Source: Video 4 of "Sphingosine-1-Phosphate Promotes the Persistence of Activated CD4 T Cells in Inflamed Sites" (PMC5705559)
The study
The authors inject activated CD4 T cells directly into the ear pinna of mice, with or without acute inflammation, and use flow cytometry and intravital two-photon imaging to study which signals affect the cells' behaviour and how long they stay there.

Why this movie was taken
It is one of a pair comparing T cells pretreated with vehicle (Video 3) or FTY720, a functional antagonist of sphingosine-1-phosphate receptors (this file, by its number and the supplement; the main text cites Video S3 for FTY720, so the treatment is not fully certain). Th1-polarised OT-II T cells expressing DSRed (red) were injected into the ear of an anaesthetised mouse given LPS 24 h earlier. Blue is second harmonic signal from the collagen network. The supplement says imaging was 6 h after cell transfer; a figure legend says 24 h. Single panel; Z stacks with 1.5 µm steps. The printed clock runs from 0 to about 25.5 min over 30 frames (about 53 s apart if evenly spaced). Scale bar 50 µm. Drift was corrected for the analysis; whether this movie is corrected is not stated.

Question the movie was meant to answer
How do the pretreated T cells move, if at all, within LPS-inflamed ear tissue, compared with vehicle-treated cells?

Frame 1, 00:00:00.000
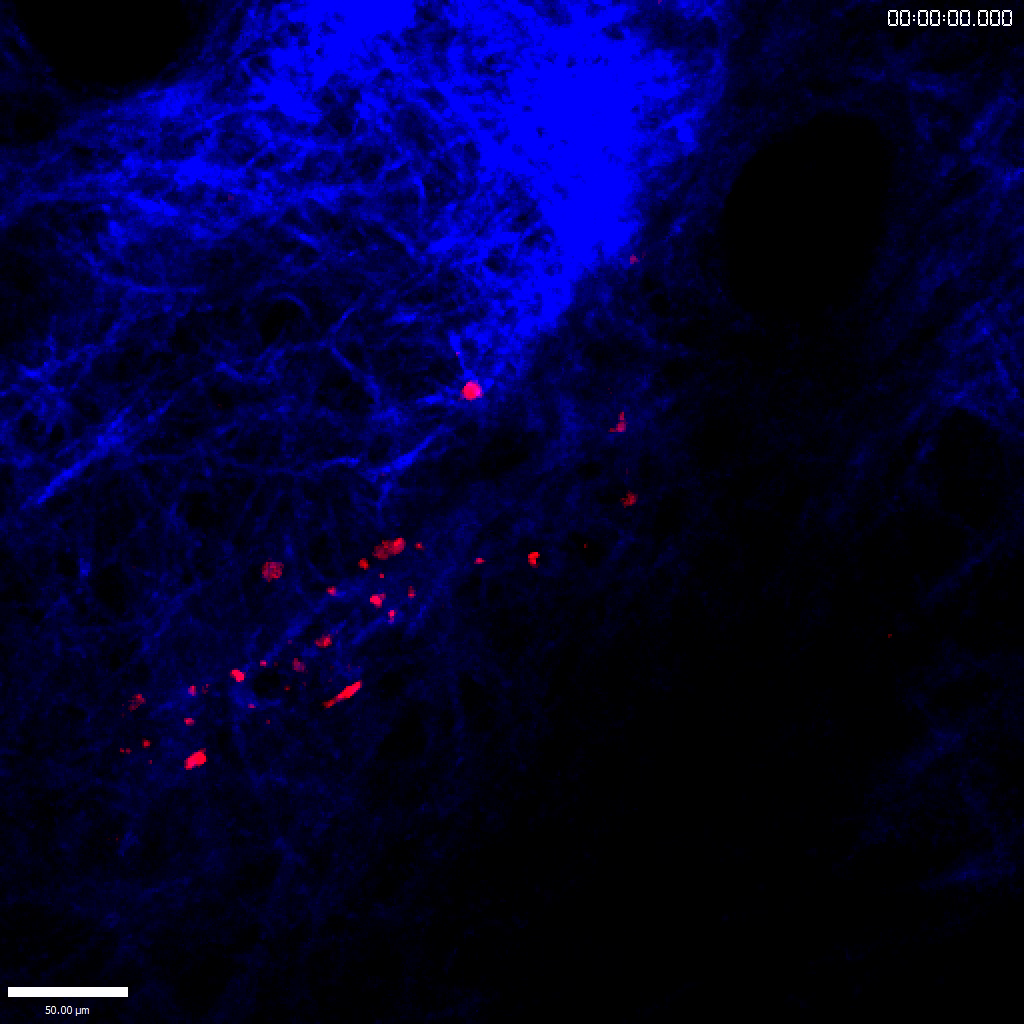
The system is the dermis of a living mouse ear, inflamed by LPS given a day earlier, into which activated OT-II Th1 cells were placed directly, bypassing entry from blood. In other inflamed-dermis imaging, Th1 cells crawl along collagen-associated fibres using αV integrins (PMC7393769); they may then stop, die or leave through lymphatics. S1P receptors can drive exit from peripheral tissues including skin (PMC8546662), though they seem to play only a minor part in egress from chronically inflamed skin (PMC3994085); FTY720 is known to make cells internalise most of them. The movie asks whether cells so treated (probably this group, though the labelling is uncertain) still move within the tissue.

The collagen's second harmonic signal shows a dense bundle grading into a loose mesh of fibres. The large oval gaps without collagen are probably hair follicles or glands.

The DsRed T cells lie mostly in a loose band about 130 µm long within the sparser matrix, perhaps marking the injection track or a vessel-side space. They differ in shape: one beside the dense collagen is round and about 8 µm wide, while another is stretched to roughly 17 µm, as a polarised crawling cell would be. Many DsRed spots are only 2–4 µm, too small for whole T cells, so they may be fragments of dead cells, material inside phagocytes, or cells partly captured in depth. Motility cannot yet be judged.

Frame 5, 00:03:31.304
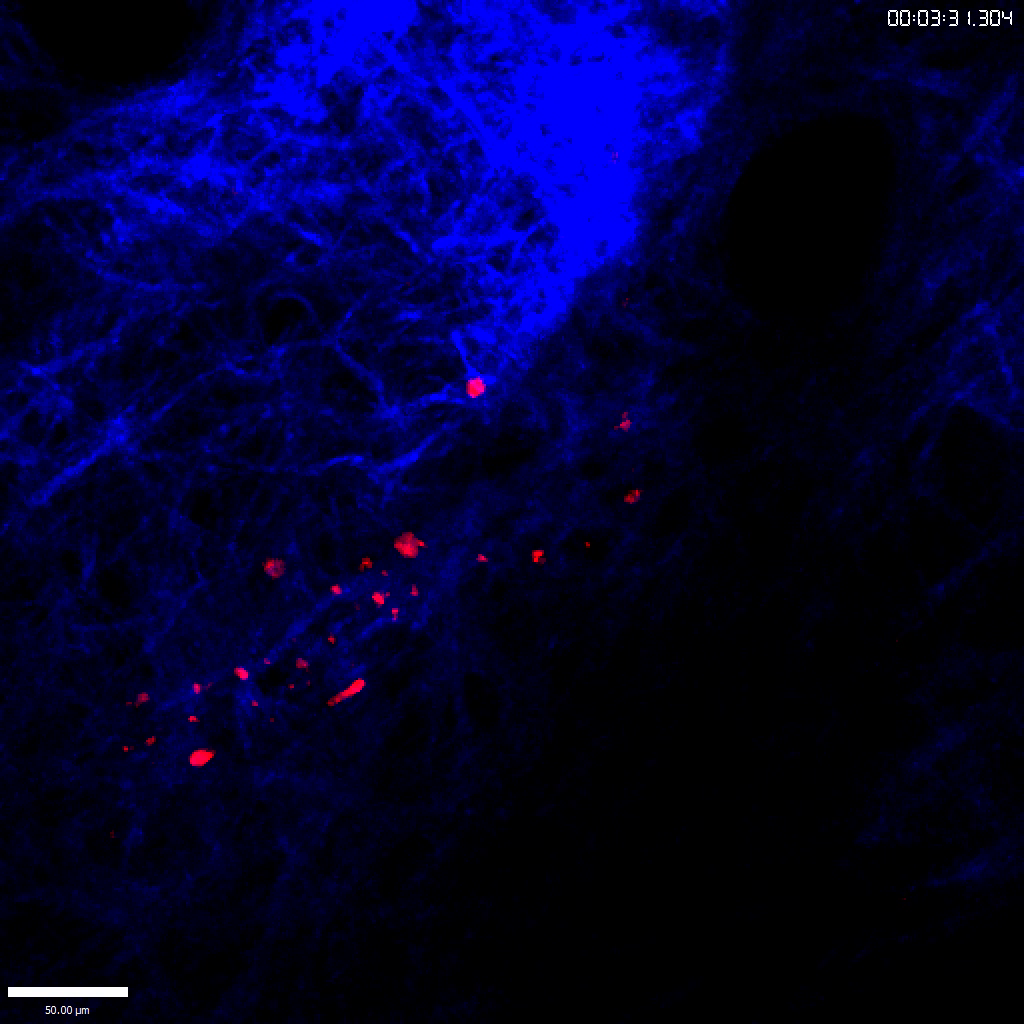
Over these three and a half minutes most of the Th1 cells hold their position, but a few crawl. Most DsRed objects share a shift of about 2 µm, which is tissue drift. The round cell beside the dense collagen stays put. The stretched cell I read as possibly crawling pulls in its tail by about 5 µm, then extends it again to its first length; it gains no ground, so it may be wedged between fibres or adhering.

Three objects do move relative to their neighbours. A roughly 7 µm DsRed body in the middle of the band sends out a thin strand, its material shifts into it, and it advances about 13 µm in 2.6 minutes before fading to a faint trace. A small immobile piece stays behind. This fits a T cell squeezing out of the imaged depth, leaving a fragment or uncovering one that was already there. A small DsRed object follows the edge of the dense collagen for about 14 µm over the same time, then fades; at about 5 µm/min it too could be a crawling T cell seen in part, or material carried by a phagocyte. One cell in the upper part of the band pulls in a dim extension, becomes compact, and advances roughly 6 µm, as amoeboid cells do when the rear contracts.

Most of the small spots shift only with the tissue, which supports the debris reading.

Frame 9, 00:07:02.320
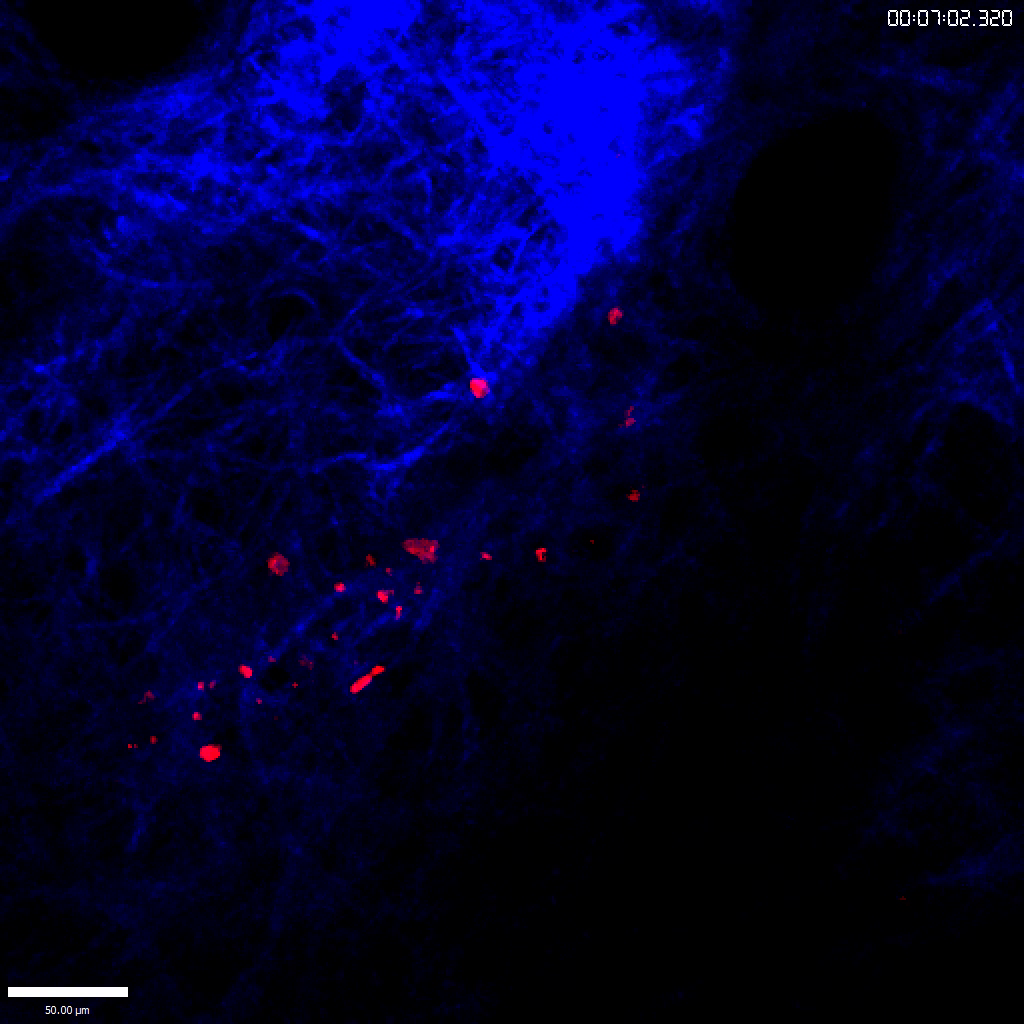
The Th1 population remains mostly stationary, but one cell is clearly crawling. The stretched cell I thought might be wedged gains about 7 µm on the neighbouring spots, along its long axis, so that reading now looks wrong. Its thin tail shortens first, then a narrow extension appears ahead of the body. This fits actin pushing the front while myosin contracts the rear, though neither is labelled. At about 2 µm/min it is slow, perhaps limited by adhesion or tight spaces between fibres.

The cell in the upper band repeatedly changes outline and broadens, yet its centre shifts only about 5 µm. It is alive and probing rather than travelling persistently.

Below the dense collagen's edge, a faint DsRed speck brightens into a nearly cell-sized object in the last minute, probably a T cell entering the imaged depth; it could be the object that faded earlier. The round cell by the collagen and most small fragments move only with the tissue.

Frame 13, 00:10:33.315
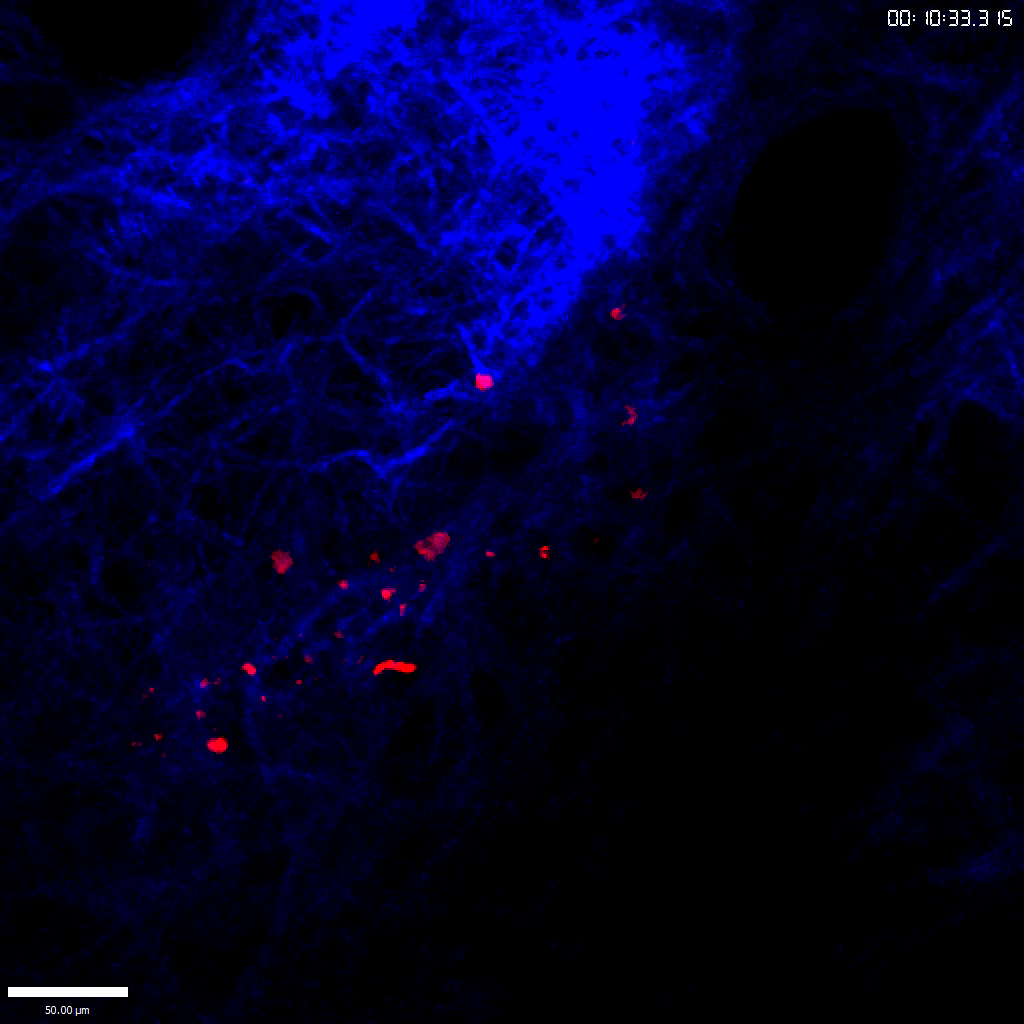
The stretched Th1 cell keeps crawling, so its motility machinery works whatever the pretreatment did to its S1P receptors. Relative to neighbouring spots it gains about 11 µm, roughly 3 µm/min, a little faster than before. Its front first swells into a second lobe joined to the body by a narrow waist. The DsRed-filled cytoplasm then shifts forward as the rear thins, and the cell ends as a bent rod about 17 µm long whose axis has swung by nearly 40°, while the path of its centre bends much less. That sequence suits a cell squeezing through a tight gap, probably with rear contraction driving its contents forward, though no fibre is visible at the waist.

The bright cell at the far end of the band elongates, reorients and rounds up again but gains only 2–3 µm. The upper-band cell remodels its outline and creeps about 3 µm. Both look alive but lack persistent polarity.

The object that brightened below the dense collagen's edge does not travel on. It stays visible in place, about 5–7 µm across, with a small outline change and only slight shrinkage, as a T cell that has paused partly within the imaged depth might. The round cell by the collagen stays put.

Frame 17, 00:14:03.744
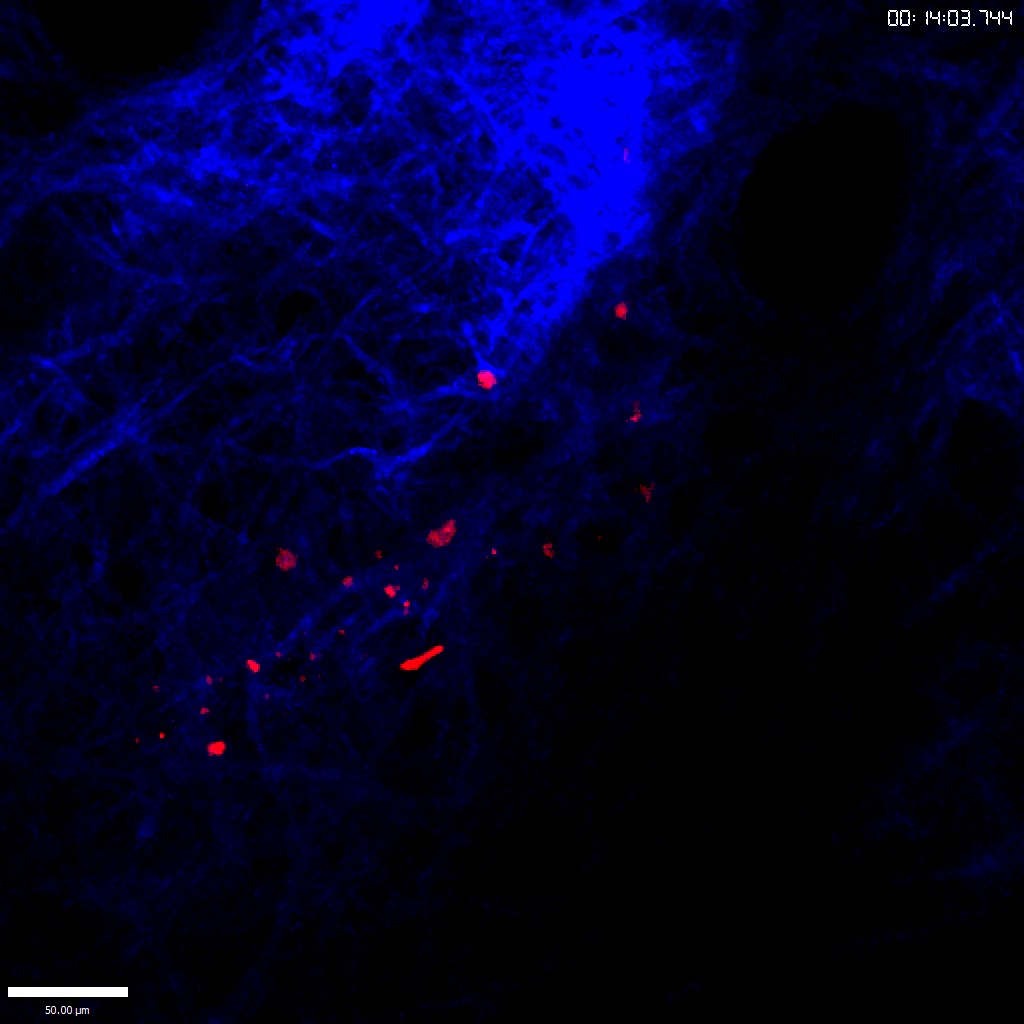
The same Th1 cell does nearly all the travelling, and it moves in steps. In the first minute it pulls in its bent tail and shortens to about 14 µm while its front barely advances, then it almost pauses. Over the next two minutes it pushes a narrow extension obliquely ahead and its bulky body follows. Relative to neighbouring spots it gains about 10 µm, still close to 3 µm/min, and ends about 20 µm long. Alternating rear contraction and frontal protrusion would produce this cycle. The body swings about 25° back towards its earlier axis, yet the centre's path since it began to crawl has bent only slightly, so this is persistent, stop-and-go travel more than local exploration.

The upper-band cell keeps remodelling its outline and gains only 3–4 µm. The bright cell at the far end shifts about 3 µm back towards its starting place, against the tissue drift. A faint DsRed sliver within the dense collagen, which has flickered at one site since the first minutes, becomes a little clearer; it moves only with the tissue and is too weak to call a cell. The round cell and most fragments stay put, so motility remains very uneven between cells.

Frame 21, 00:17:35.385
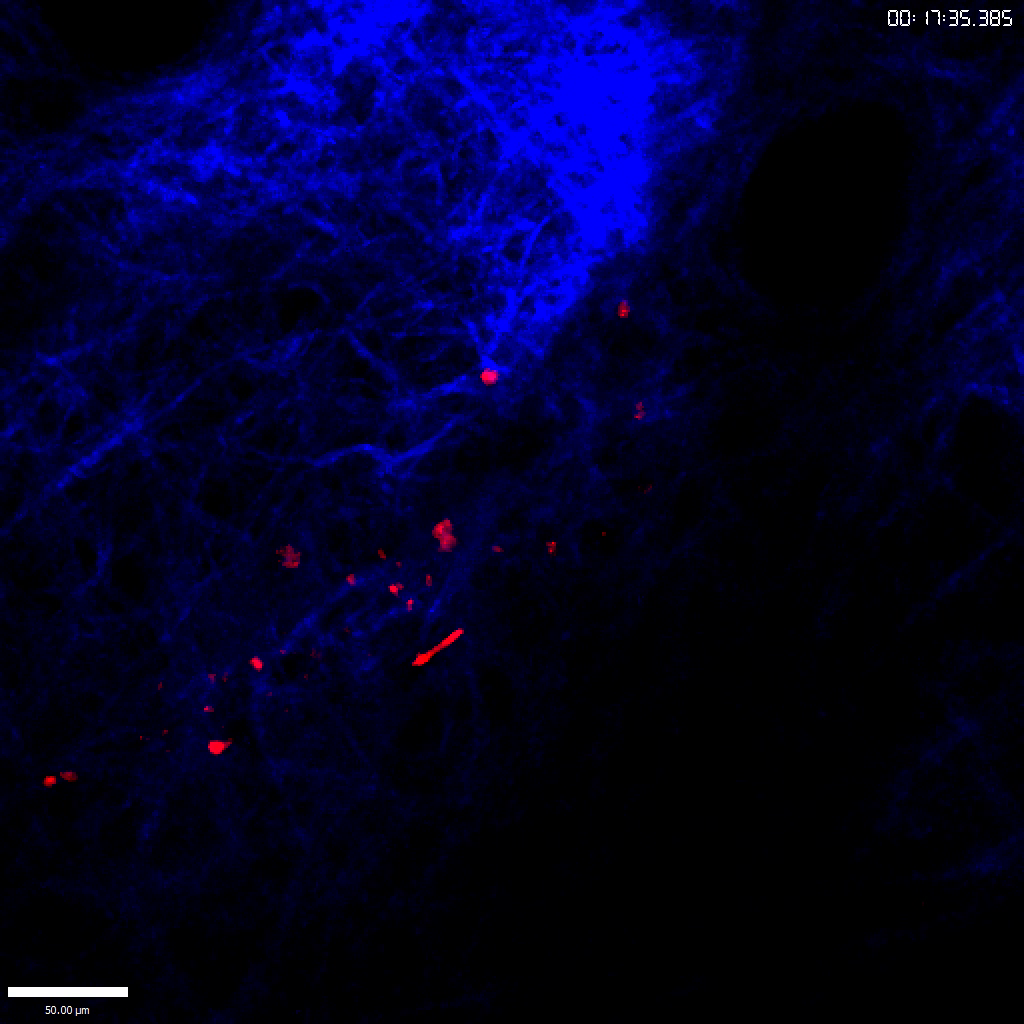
A second, much faster DsRed object now crawls into view, entering near 15 minutes from the far side of the tissue, beyond the end of the band, and heading toward it. A minute later it is one continuous arched body about 16 µm long; then a gap opens between a bright rear and a dimmer front, which together span about 13–15 µm. Its bright rear part advances about 8–9 µm/min over the last two minutes. This fits one T cell squeezing through a gap, its waist too thin or too deep to see, though a phagocyte carrying DsRed material is possible and two cells in file less so. If it is a T cell, fast migration remains possible in this inflamed matrix despite the pretreatment.

The familiar crawler slows to about 1 µm/min for two minutes, then its front drives forward without turning. Its front gains about 9 µm on its neighbours but its rear only 3–4, so it stretches to about 25 µm, probably because rear release lags behind protrusion.

The upper-band cell reshapes without net travel, and the round cell stays put. The faint sliver in the dense collagen fades out again, so it gives no support for a cell entering there.

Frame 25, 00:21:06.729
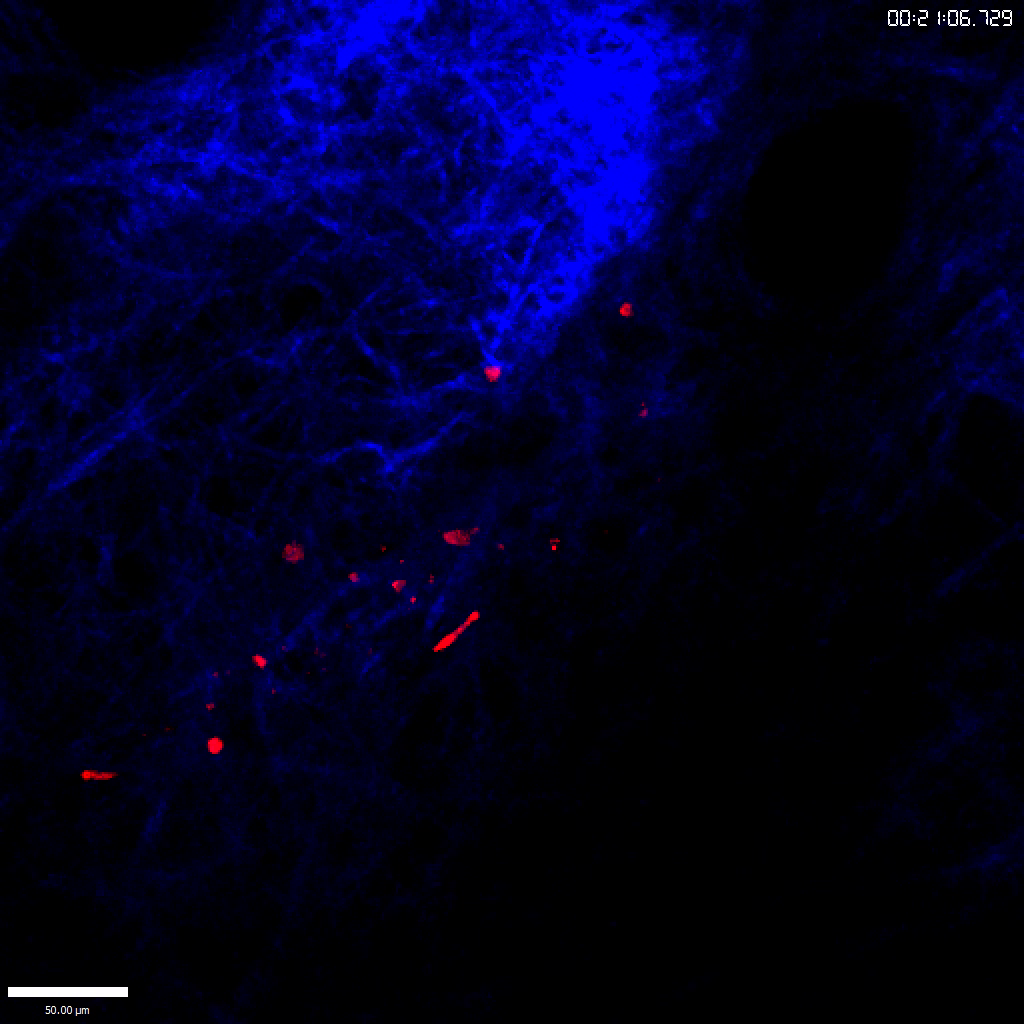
The fast newcomer now reads as a single polarised cell, probably a Th1 cell. Its bright rear and dimmer front advance together, and the gap between them fills to leave one continuous body about 14 µm long; two cells in file is now less likely. It also slows, from nearly 7 µm/min to about 3 µm/min relative to neighbouring spots, so its speed changes within minutes, perhaps with tighter matrix or stronger adhesion.

The familiar crawler holds its heading more steadily. Its rear gains about 9 µm and its front about 8, so rear release now keeps pace with protrusion, at close to 2.5 µm/min. Its tip ends as a small knob on a narrow neck, as if probing a gap.

The upper-band cell swings its long axis by roughly a right angle, extends a thin tip and gains about 5 µm, possibly starting to polarise. The bright far-end cell does the reverse, losing its small protrusion and rounding up. The round cell by the collagen stays anchored.

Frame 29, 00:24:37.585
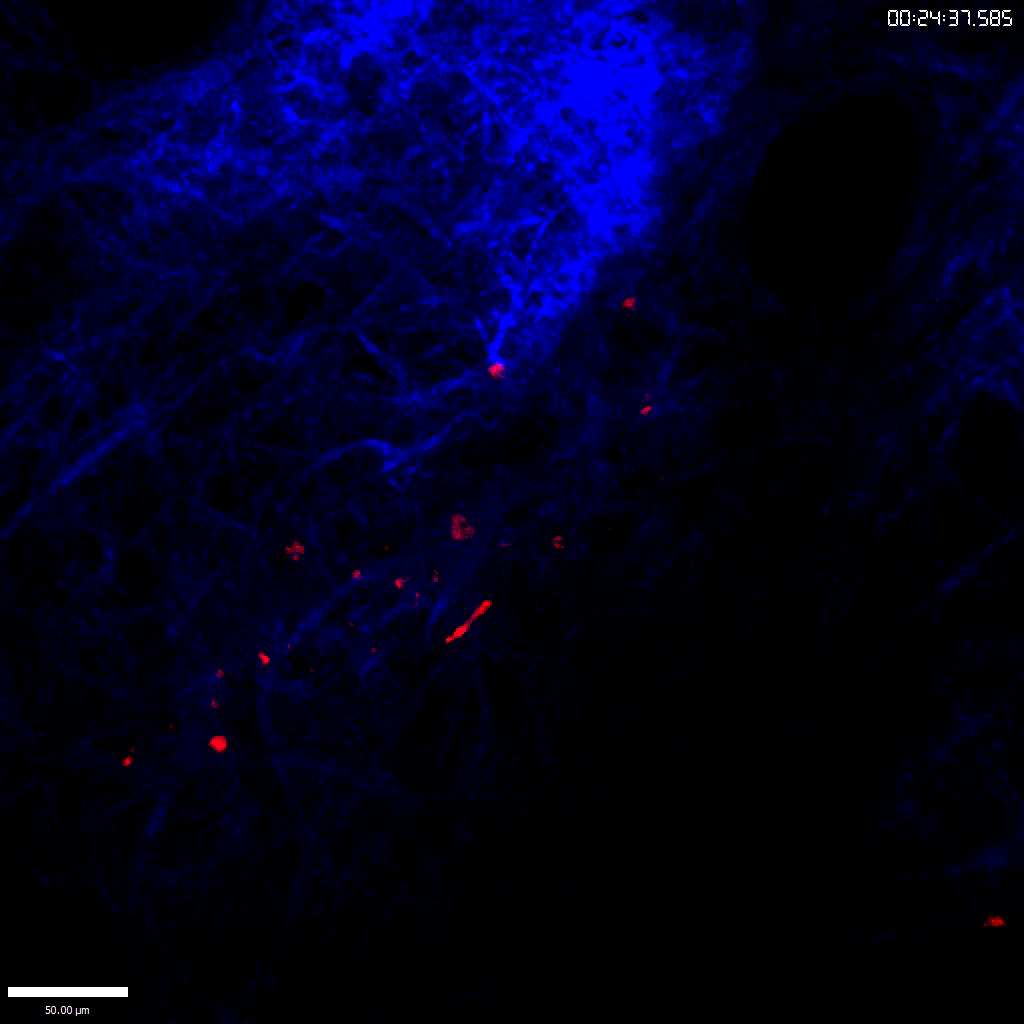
The fast newcomer probably crawls out of the imaged depth, front end first. Its dim front thins to a broken strand, then its bright rear shrinks to a speck of about 4 µm while still moving toward the band and veering slightly. That remnant gains roughly 16 µm on neighbouring spots, about 4–5 µm/min, so the cell did not settle after slowing. Stationary cells also dim as the movie runs, but much less steeply than this one. Fading by diving fits its continued advance better than cell death would, though only depth data could confirm it.

The familiar crawler keeps its heading but slows to about 1–1.5 µm/min. It gains only about 5 µm, front and rear together, and stays near 23–24 µm long, as if confined in a narrow track between fibres.

The upper-band cell withdraws and re-extends thin tips, then broadens again, so it was not polarising durably. A new DsRed object appears near 23 minutes about 250 µm from the crawler, as a dim strand more than 10 µm long reaching in from the margin of the imaged field. Its trailing end draws in by at least 6 µm within a minute and it gathers into a brighter body about 8–9 µm wide. It is probably another T cell, crawling in from the side while also coming into focus. The collagen-edge cell remains anchored.

